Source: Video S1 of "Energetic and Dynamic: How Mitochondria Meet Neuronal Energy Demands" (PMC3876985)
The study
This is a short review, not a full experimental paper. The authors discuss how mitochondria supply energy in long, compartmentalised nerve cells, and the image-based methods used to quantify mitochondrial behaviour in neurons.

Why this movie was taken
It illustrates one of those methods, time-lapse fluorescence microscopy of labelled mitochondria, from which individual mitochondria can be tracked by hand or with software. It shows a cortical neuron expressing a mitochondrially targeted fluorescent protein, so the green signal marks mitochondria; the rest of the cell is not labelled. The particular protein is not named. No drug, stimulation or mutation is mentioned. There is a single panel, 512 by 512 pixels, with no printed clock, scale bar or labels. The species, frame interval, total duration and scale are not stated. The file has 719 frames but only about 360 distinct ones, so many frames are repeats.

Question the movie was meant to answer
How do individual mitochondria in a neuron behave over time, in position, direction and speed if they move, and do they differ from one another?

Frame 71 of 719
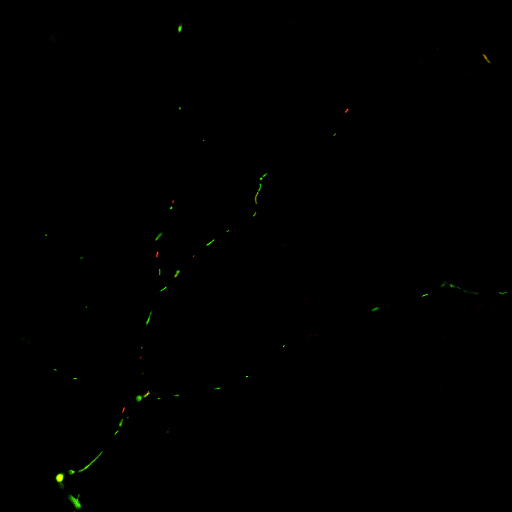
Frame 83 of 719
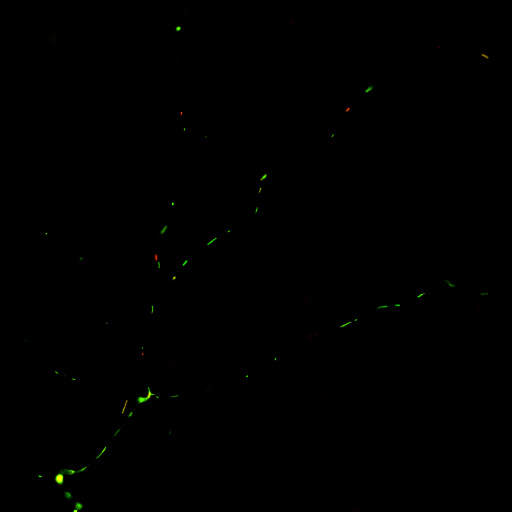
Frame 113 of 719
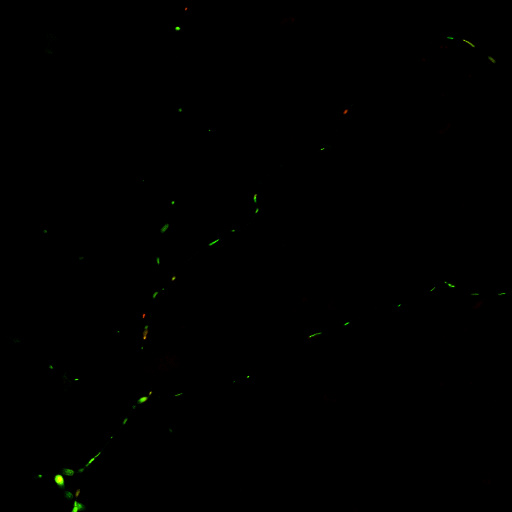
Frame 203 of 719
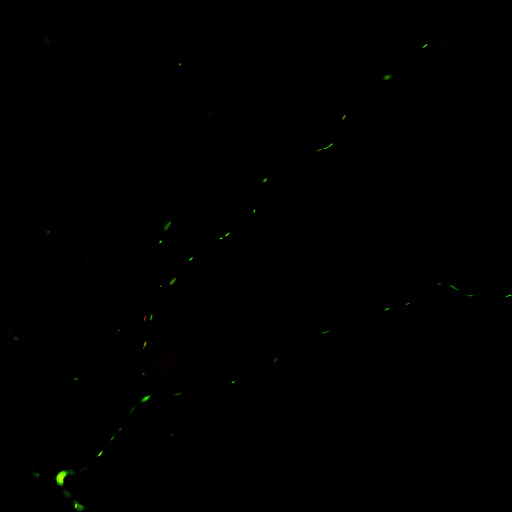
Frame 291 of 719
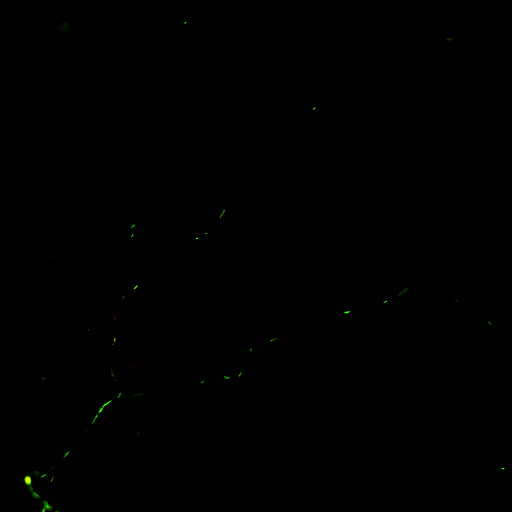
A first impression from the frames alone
After a docked and a moving mitochondrion mix, a small piece stays at the site and the larger piece leaves. The notes record the same size asymmetry three times. At the upper fork (35-45) a small dual-signal piece stays and a longer one leaves. At the upper docked site (about 441-465) a small faint piece stays and the other leaves outward. At the lower docked site (about 529-565) the mixed rod leaves and a dot remains. If this is one process, an anchored mitochondrion could swap matrix with a passer while the anchor keeps a small membrane remnant, so the site is held while most of the material is exported. Fusion followed by fission is established, and moving-stationary pairs are known to dominate in fly motor axons. The repeated small-stays, large-leaves outcome is the unexplained part. It rests on three events, and the third is imperfect because its remnant dot carries no tag.

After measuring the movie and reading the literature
Docked mitochondria swap contents, with no size rule
In one nerve cell, parked mitochondria fuse with passing ones, mix contents and split again, but in four splits the piece left behind was clearly smaller once, nearly equal once and larger twice, so a "small stays, large leaves" rule is not supported.

The movie is labelled trafficking, but red and green mitochondria occur together near the first branch, so fusion can be followed by colour. The first reader proposed that when a docked mitochondrion mixes with a passer, a small piece stays and the larger leaves. Only one of the three cited cases clearly shows this.

At the upper fork, a green docked rod and a red mover pass through a colour gradient and become one evenly mixed rod, with signal close to the sum of the two. At frame 45 it divides; both pieces have the mixed colour and about a third stays. This is fusion, mixing and fission.

The second case is a true exchange, but its few-pixel daughters are near equal: 38-45% stays, which leans the reader's way without making a remnant.

The third fails. The dot left at the lower site was already visible as a separate green mitochondrion sliding down from above, unchanged before and after. The docked mitochondrion fused with another green mover coming from below, and the whole product left.

Searching both paths by kymograph gave two opposing cases. The same fork resident later fuses with a green passer and ends larger, from a mean of 1966 to 3353, while its red fraction falls from 0.48 to 0.31. Between 55% and 78% stays, depending on frame and method, because neighbours overlap. On the right branch, a small docked piece ends at 1544 after starting at 590, keeping about 59%. This case is weaker: total signal rises, so a third mitochondrion probably joined.

In total, the docked position kept under half in two of four splits, only one of them clearly, and over half in two; a fifth event left nothing. All are from one cell, found by eye. A modest bias cannot be excluded, but the small-remnant rule is not supported. That the kept share depends on where division falls relative to an anchor is my inference; no anchor was labelled.

The Primer says fission follows fusion and Figure 2B shows unequal daughters, without docked or moving labels. The nearest paper I opened, in fly axons, reports that most events join stationary with moving mitochondria and that size can rise or fall. A model of such exchange is also published. The group's own experimental paper could not be read. Video S2 shows one fusion without a split and cannot test the claim. What is left as new is a few two-colour examples, so interest is low.

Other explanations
(a) An anchor keeps a small remnant and exports most material. For: event 1 clearly, event 2 weakly. Against: event 4's resident grows from 1966 to 3353, event 5's from 590 to 1544, event 3 leaves nothing. Probability 0.07.
(b) Fission restores each partner's former size. For: event 4 returns the fork resident near its first size (2959, then 1966, then 3353). Against: event 1 removes about a third, and event 5 more than doubles the docked piece. Probability 0.05 as a rule.
(c) Overlap without fusion. For: such crossings are common, e.g. frames 51-55, 69 and 85 at the fork, where the resident's colour is unchanged. Against: colour changes persist, fork red fraction 0.25 to 0.48 to 0.31, and events 1 and 2 give daughters of the mixed colour. Under 0.03 for events 1, 2 and 4; perhaps 0.1 for event 5, whose contrast is weak.
(d) A separate mitochondrion mistaken for a remnant: shown for event 3 only; excluded for event 1 by colour.
(e) Focus, clipping or compression biasing size: shares hold over thresholds 15-40 in events 1 and 2. The leaving piece in event 4 dims, possibly by defocus, so its 78% is an upper figure.

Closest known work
Nearest opened: PMC4705540 (keyword passages), fly larval motor axons: 27 of 35 fusion/fission events were between stationary and moving mitochondria, combined events could raise or lower size, stationary ones averaged about 77% larger. Same: docked-moving exchange with size change in both directions. Differs: fly, size tracking and photobleaching rather than a two-colour tag. LEFT AS NEW: only two-colour examples in one cortical neuron and one resident followed through two exchanges; no rule.
PMC8216566 (passages): model of passers exchanging content with docked mitochondria ("Space Station") against whole replacement ("Changing of the Guard"). Events 1, 2 and 4 resemble the first, event 3 the second. Theory, no size partition.
PMC4798454 (opened): abstract from this group on the fusion-fission cycle; no staying/leaving sizes.
PMC3359327 (not opened; abstract): fusion followed by fission in HeLa and MEF cells.
The group's experimental paper (reference 20) was not found by search and not read, so it may already report partition sizes.

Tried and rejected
Drift and spliced frames: one-frame jumps at 291 and 511, compression damage at 389 and 567, none at a measured split (frame sheets). Saturation: one pixel in the frames tested. Threshold: shares stable for events 1 and 2. My first statement that event 4's leaving piece was under half the resident was wrong for frame 147, where it measures 2939 against 3607 with overlap; the range is now 55-78%. Signal conservation failed for event 5. Averaging event 2's staying piece over 465-500 gave SD 192 on a mean of 353, too noisy to use. Emission at 221-233 from the lower site not counted: the piece may only have passed. Right-branch event at 143-165 not counted: crossings make the split unreadable. Event search was by eye on kymographs and may have missed cases.

